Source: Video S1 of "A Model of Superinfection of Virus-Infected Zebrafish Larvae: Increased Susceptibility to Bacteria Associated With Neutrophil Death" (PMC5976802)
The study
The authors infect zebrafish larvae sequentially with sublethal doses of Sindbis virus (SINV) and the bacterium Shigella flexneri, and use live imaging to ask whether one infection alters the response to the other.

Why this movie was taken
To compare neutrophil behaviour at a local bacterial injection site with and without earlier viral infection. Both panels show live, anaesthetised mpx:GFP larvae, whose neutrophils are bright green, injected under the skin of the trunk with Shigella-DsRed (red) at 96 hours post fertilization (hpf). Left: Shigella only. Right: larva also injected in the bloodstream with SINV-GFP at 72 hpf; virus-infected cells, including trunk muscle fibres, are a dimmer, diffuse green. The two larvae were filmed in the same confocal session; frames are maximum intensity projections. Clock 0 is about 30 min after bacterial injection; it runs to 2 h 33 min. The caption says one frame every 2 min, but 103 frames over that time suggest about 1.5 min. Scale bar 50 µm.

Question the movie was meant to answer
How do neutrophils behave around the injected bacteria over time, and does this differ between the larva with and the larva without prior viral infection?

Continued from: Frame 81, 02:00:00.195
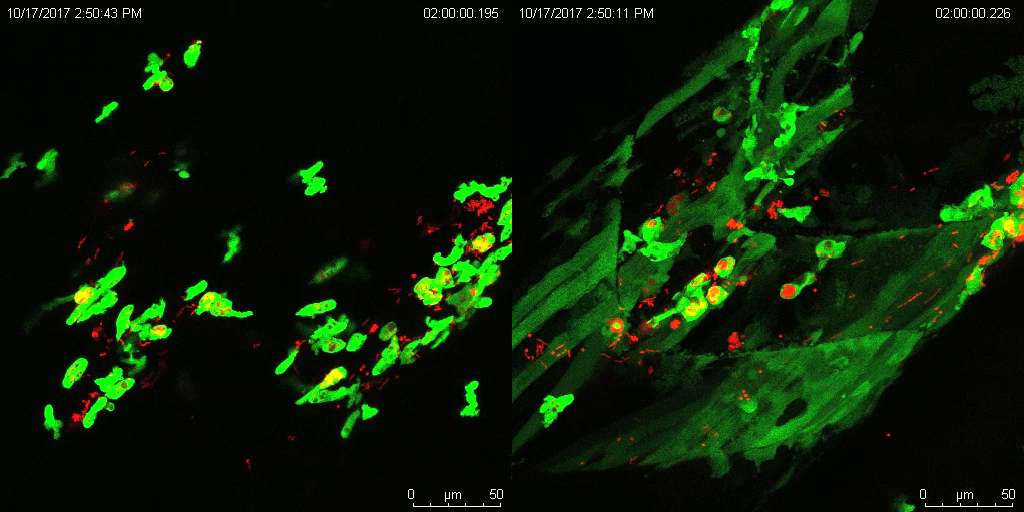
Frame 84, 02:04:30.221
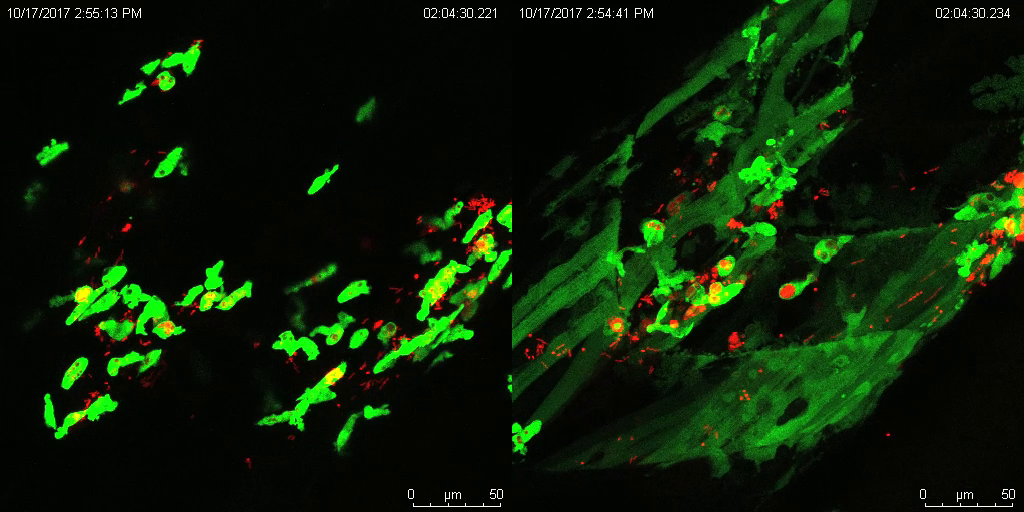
In the Shigella-only larva, the bacterial clump at the band's lower end is still contested. Neutrophils press on it from opposite sides by 121.5 minutes, it lies partly bare and drawn out at 123, and GFP largely covers it again by 124.5. Its position barely changes, suggesting an anchored mass that several cells tug at or partly engulf, rather than cargo one cell can carry off. Neutrophils capping the upper-band clump also leave it exposed, while others stretch over bacteria at the lower flank. Outside the band, one neutrophil forks into two protrusions and loses the fork within 1.5 minutes, probably choosing between directional cues.

In the co-infected larva, neutrophils gather below the upper infected muscle and around the central loaded cells, which remain in place. Near the far band, neutrophils shift aside and uncover bacteria; the dead cell's remnant below the central group remains bare. Reversible contact therefore occurs in both larvae, and is not specific to SINV.

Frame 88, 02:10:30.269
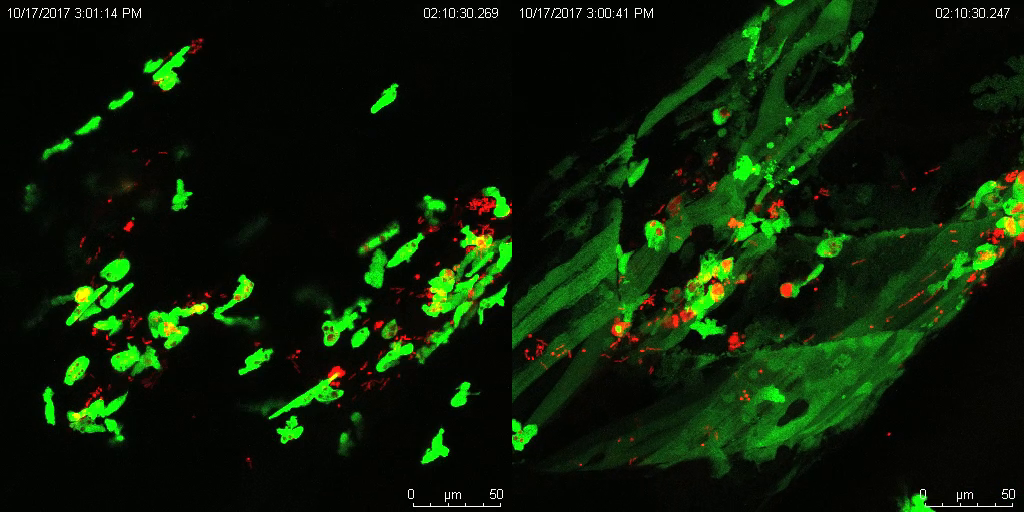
In the Shigella-only larva, neutrophils again fail to clear the dense clump at the band's lower end. A GFP-bright cell covers it at 124.5-126 minutes and stays engaged through 129, then leaves it mostly bare by 130.5, with only a narrow protrusion inserted and a tapered body stretched away. The clump has not moved, so the cell is probably pulling against an anchored mass or retracting. Mid-band neutrophils briefly link into a bridge at 126-127.5 minutes, then separate, while DsRed-filled, probably phagosomal compartments persist beside them. Another neutrophil crawls away from the bacteria at about 10 µm/min, so some cells leave while others engage.

In the co-infected larva, neutrophils keep searching: one crawls just outside the lower infected muscle, and another brightens over it, probably rising from depth. Central loaded cells stay put. Beside the upper group, the beaded neutrophil-bright material separates into many small GFP bodies by 127.5-130.5 minutes. They are probably neutrophil fragments: swarming neutrophils at zebrafish wounds also bud off and shed pieces of cytoplasm (PMC8298094). Debris from SINV-infected cells could look the same.

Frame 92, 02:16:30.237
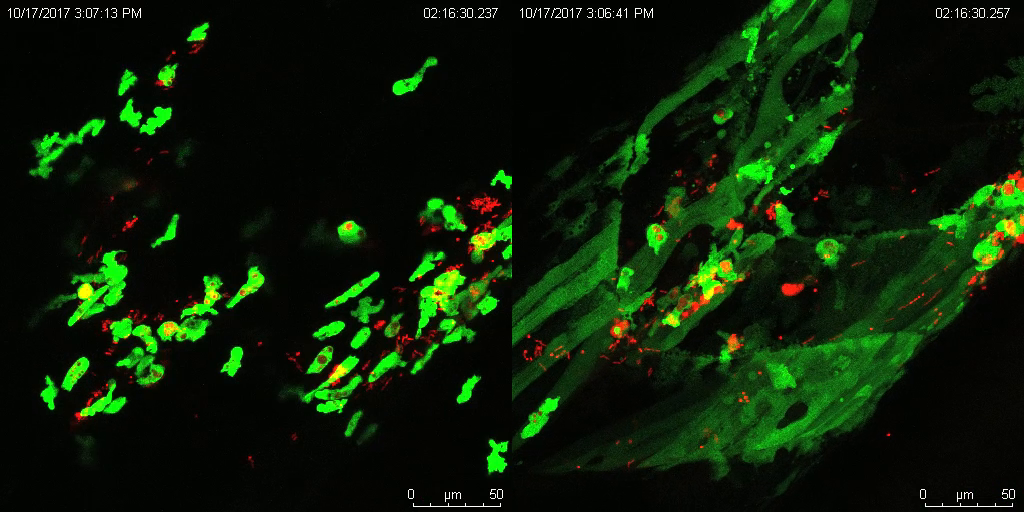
In the Shigella-only larva, neutrophils take turns on the anchored clump at the band's lower end. The cell that had been pulling from the outer side covers it at about 133.5 minutes. By 135 the clump is exposed again, with a second neutrophil inserting a narrow protrusion from the band side and overlapping it by 136.5. The clump's position stays fixed, supporting repeated partial engulfment rather than removal. Mid-band neutrophils tighten around loaded cells, while a DsRed-containing one, probably from the band's upper side, shifts outward nearly 20 µm and rounds up, perhaps pausing to process its cargo.

In the co-infected larva, another loaded cell loses its GFP. Between the centre and far band, the rim around a rounded DsRed mass stretches a process toward a neighbour at 130.5-132 minutes, then dims in place and is gone by 135, leaving the mass bare. Lysis would explain the fading rim; withdrawal of an engulfing neutrophil through the process is also possible. A neutrophil from the central group meanwhile revisits the remnant of the cell that lysed at 93 minutes, which gains a GFP overlap from 132, a possible scavenging attempt. Another crawls along the band's edge and stretches into it. The small GFP bodies largely disappear, so probably most were cleared or broke down.

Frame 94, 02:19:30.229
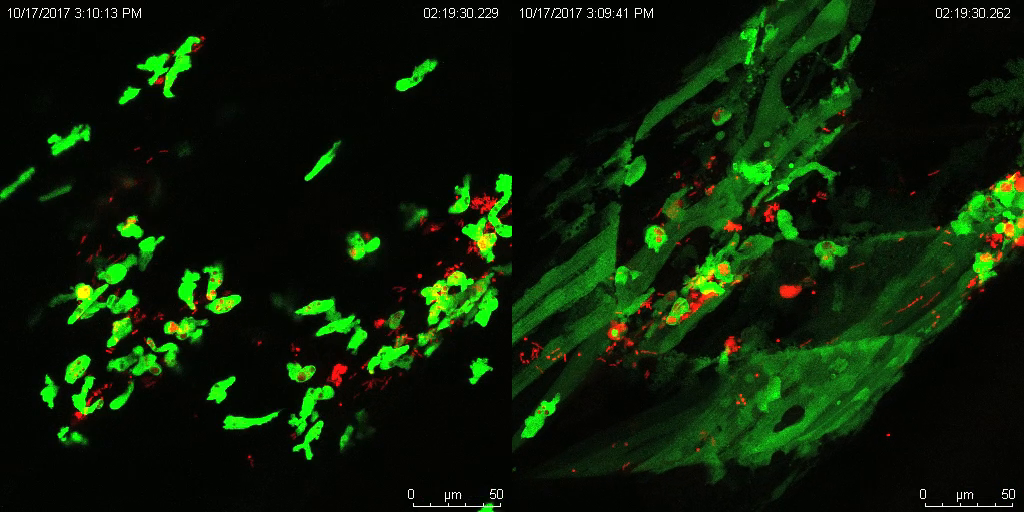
In the Shigella-only larva, neutrophils again release the anchored clump at the band's lower end. The overlapping cells have largely withdrawn by 138 minutes and it lies bare by 139.5, still in place. A long neutrophil beside it crawls away at roughly 20 µm/min, so contact does not hold these cells for long. On the upper flank, scattered neutrophils converge into a touching group around a small bacterial patch, while others move outward. The rounded DsRed-containing cell outside the band dims at 138, then is bright again at 139.5 with a partner or new lobe against it. That probably reflects movement in depth, a reminder that brief GFP dimming alone does not prove lysis.

In the co-infected larva, neutrophils pack more tightly around the far band's bacteria, so collective gathering there is still possible after SINV. The lysed cell's remnant below the central group loses most of its GFP overlap, so the scavenging attempt has probably failed. Most central loaded cells stay put, and the DsRed mass that lost its GFP rim remains bare, without the return of signal that movement in depth would allow.

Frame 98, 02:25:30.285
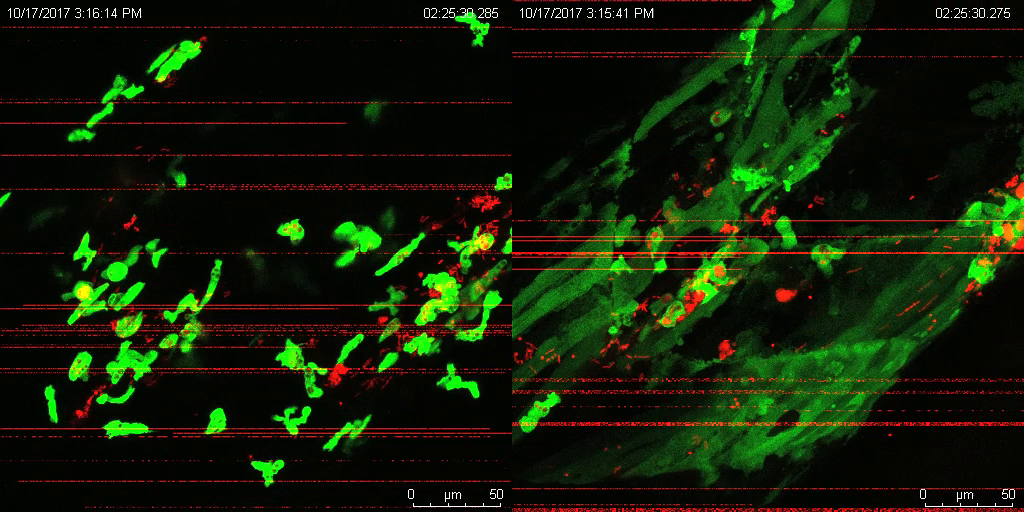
In the co-infected larva, two more loaded cells break down. In the upper central group, a rounded DsRed-containing cell that had stayed intact loses much of its GFP body from 142.5 minutes. A GFP piece pulls away on a thin strand while the DsRed stays behind, which fits fragmentation better than crawling off with cargo. At the lower end of the central bacteria, a stationary cell with a DsRed ring around a GFP core loses the ring between 141 and 144 minutes, keeping only the core. It may be an unlabelled macrophage that had eaten neutrophil material and bacteria and has now burst. The far-band cluster loosens and exposes bacteria, so gathering is reversible there too. Renewed detector streaks prevent comparison of bacterial load.

In the Shigella-only larva, neutrophils gather around loaded neighbours as well as packed bacteria. The rounded DsRed-containing cell outside the band sits in a touching group from about 141 minutes, though few free bacteria are visible there. Signals from that cell could explain this, but so could chance crossing in projection. Another DsRed-containing neutrophil crawls roughly 25 µm across the gap after 142.5 minutes and rounds up near this group, so cargo can travel with the cell. On the upper flank, neutrophils hold a file leading to the small bacterial patch. The anchored clump stays bare until a slender neutrophil touches it at 145.5.

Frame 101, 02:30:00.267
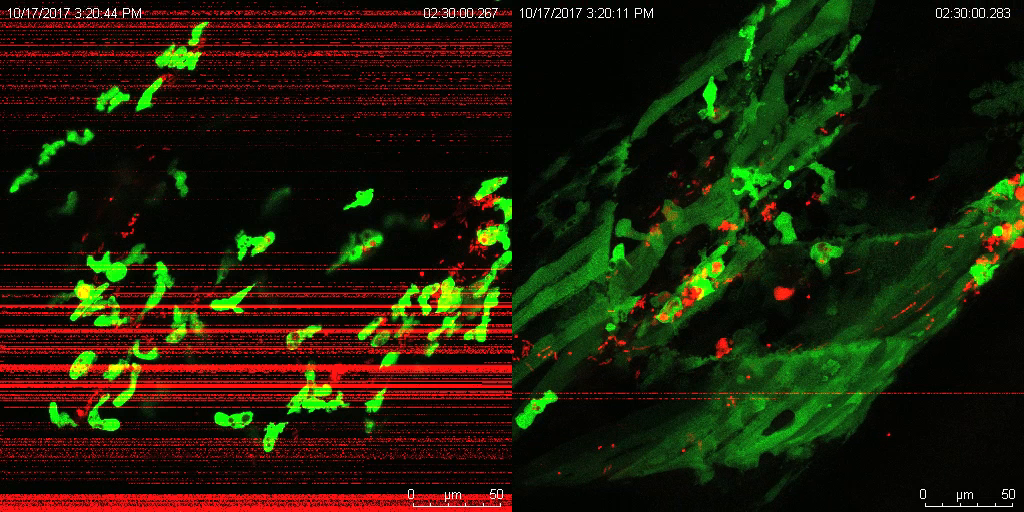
In the Shigella-only larva, neutrophils keep cycling through contact, release and regrouping. The slender cell still touches the anchored clump at 147 minutes but has left it bare by 148.5, and several neighbours then bunch just beside it without covering it. Upper-band neutrophils close around a bacterial mass at 147 and separate again within 1.5 minutes. A cell near the anchored clump shows several round GFP-excluding compartments, some with DsRed, then extends a long protrusion by 150, so probable phagosomes do not stop it polarising. The loaded group in the gap loosens, exposing DsRed inside one cell; its partners' stay was brief. The upper-flank file also breaks up, its rear cells moving outward.

In the co-infected larva, a neutrophil crawls along upper infected muscle at about 10 µm/min and reaches a rounded DsRed-containing cell by 150, so guidance persists late. In the upper central group, the cell that began breaking down at 142.5 minutes has lost its GFP outline by about 148.5, and the small GFP piece drawn off it fades by 150. Only scattered DsRed stays, which favours lysis over a neutrophil leaving. The remnant below the central group is bare.

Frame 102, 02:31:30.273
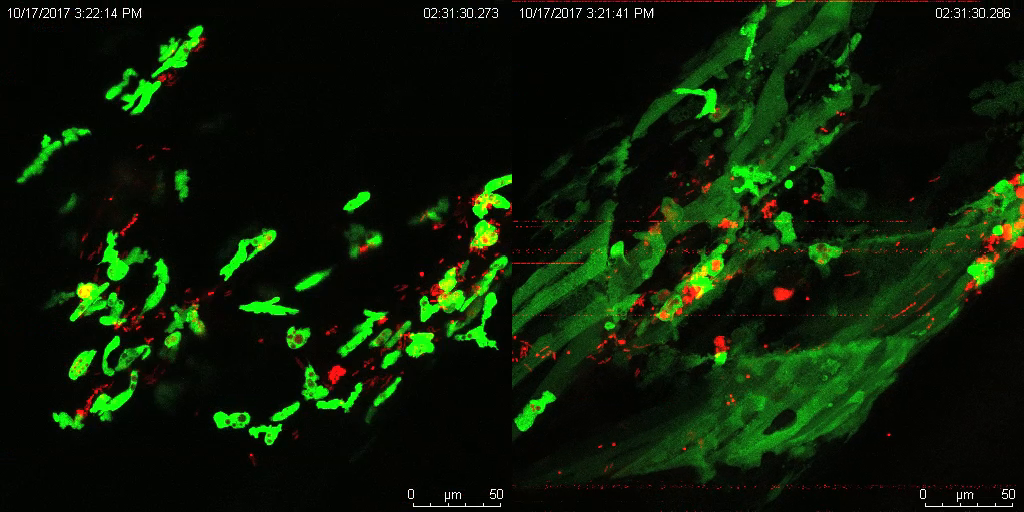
In the Shigella-only larva, neutrophils with probable phagosomes still switch between polarised and rounded states within 1.5 minutes. The cell that had put out a long protrusion near the anchored clump appears to withdraw it and now sits round, with several GFP-excluding compartments, the largest holding DsRed. Carrying cargo therefore neither locks the cytoskeleton nor commits the cell to crawling. The bunch beside the clump loosens into a vacuole-rich cell and stretched neighbours, yet none covers it. One elongated neutrophil probably leaves the loaded group in the gap at roughly 10 µm/min. With most detector streaks gone, clumps and scattered bacteria remain outside cells: heavy recruitment has not meant complete clearance.

In the co-infected larva, the lysed cell's remnant below the central group regains bright GFP along the edge facing the lower muscle, probably a neutrophil revisiting it. The cell that reached the loaded rounded cell by upper muscle bends and extends a process away, so it remains motile. The remaining central loaded cells stay put, and the DsRed mass between the centre and the far band is still bare.

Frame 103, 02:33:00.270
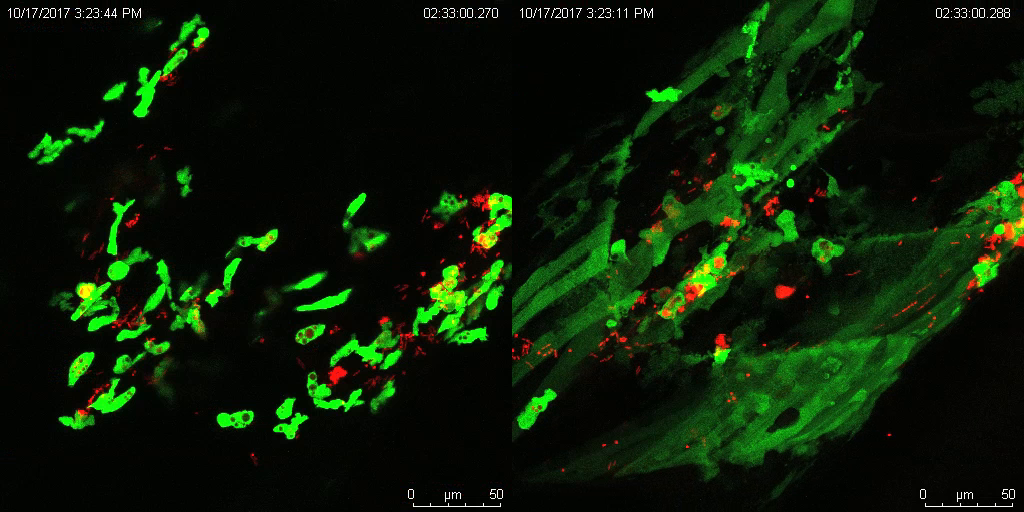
In the Shigella-only larva, neutrophils remain motile to the end, including those carrying cargo. The rounded vacuole-rich cell near the anchored clump elongates within 1.5 minutes yet keeps its GFP-excluding compartments, the largest still holding DsRed, so these probable phagosomes survive repolarisation. In the gap, a DsRed-containing cell thins into a narrow neck as its neighbour separates, and smooth, elongated neutrophils advance toward the band at roughly 10-20 µm/min. Mid-band cells pack around loaded neighbours, but the clump stays bare with neutrophils curved beside it.

In the co-infected larva, the neutrophil by upper infected muscle crawls about 20 µm away from the loaded rounded cell and becomes compact, confirming a brief contact. A GFP-bright cell still caps one edge of the lysed cell's remnant below the central group. The remaining central loaded cells stay put.

Across the movie, prior SINV did not abolish recruitment: bright neutrophil area about doubled in both larvae. Without SINV it is still nearly twice its start, whereas with SINV it has fallen slightly below its start, and loaded cells that lost GFP in place were seen only there. This points to poor survival more than failed recruitment. One larva per condition, with unequal bacterial placement and virus-derived GFP, cannot establish SINV as the cause.

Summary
Neutrophils crawl by actin-driven protrusion toward bacterial and damage signals, engulf bacteria and often recruit neighbours. At clock 0 both larvae already had neutrophils among Shigella, some overlapping DsRed. In the Shigella-only larva, about twenty cells occupied one flank. They clustered there by 28 min, and by 48 min roughly ten or more had reached the nearly empty far band. The area of bright neutrophils more than doubled by 126 min and was still nearly twice its start at 153 min. Clusters formed and dissolved within minutes, probably through local relay signals. Cells with bacteria in probable phagosomes could still crawl. DsRed outside GFP cells fell by about 60% in both larvae by 64-66 min, consistent with uptake, but one bacterial clump survived repeated visits. In the co-infected larva, neutrophils crawled, clustered and found bacteria, and their bright area also nearly doubled by about 78 min. After about 110 min it declined, ending slightly below its start. Rounded, loaded cells lost GFP in place while their DsRed stayed: one at 50-58 min, at least three together at 84-88, one at 91-94, one at 142-148 and possibly one at 130-135. Neutrophils visited one such remnant without clearing it.

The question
The movie answers this partly. Without SINV, neutrophils increase at the site, spread across it and keep revisiting bacteria (compare 0, 64, 112 and 153 min). With prior SINV they are recruited and engage bacteria, with an initial rise similar in proportion, but the population is not sustained. Recurrent GFP loss with cargo left behind suggests that poor survival of loaded phagocytes contributes more than failed recruitment. No such in-place loss was found among the Shigella-only cells examined, where neutrophils that uncovered bacteria could be seen moving off. In a second co-infected larva from the same study, a rounded loaded neutrophil also bursts between two frames, and another neutrophil approaches its remains. One larva per condition here, unequal bacterial placement, different starting distributions and virus-derived GFP prevent attribution to SINV. Clearance cannot be compared reliably, and GFP loss is not a direct test of membrane rupture.

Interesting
1. In the Shigella-only larva, neutrophils increasingly carry round GFP-excluding compartments (87-153 min), some without visible DsRed. These could be phagosomes with degraded bacteria or swollen fluid-filled vacuoles. I am confident of the compartments, less of their identity. Membrane and acidification reporters, with dead bacteria as a control, would help.

2. In the co-infected larva, a rounded DsRed mass between the centre and far band keeps a GFP rim until about 130 min; the rim fades by 135 and the mass stays bare to 153. A dead phagocyte may leave concentrated bacteria behind, or an unlabelled macrophage may hold them after a neutrophil withdraws. Confidence is moderate. A macrophage reporter, a membrane-integrity dye and type III secretion-mutant Shigella would separate these.

3. In the Shigella-only larva, a loose bacterial pile halves in area by 9 min, before any GFP neutrophil touches it, and becomes a smooth compact mass by 48-50 min. An unlabelled macrophage may be gathering bacteria and later holding the clump that neutrophils cannot take. Confidence in the compaction is high, in its cause low. A macrophage reporter or macrophage depletion would test it.

4. Small holes and GFP beads appear along the upper SINV-GFP-positive muscle after about 70 min, suggesting local fibre damage from virus, bacteria or neutrophils. Confidence is low to moderate: neighbouring fibres keep their outline, the lower muscle's signal is steady, and neutrophils cover this area early on. A muscle-membrane marker in SINV-only and neutrophil-depleted larvae would test this.

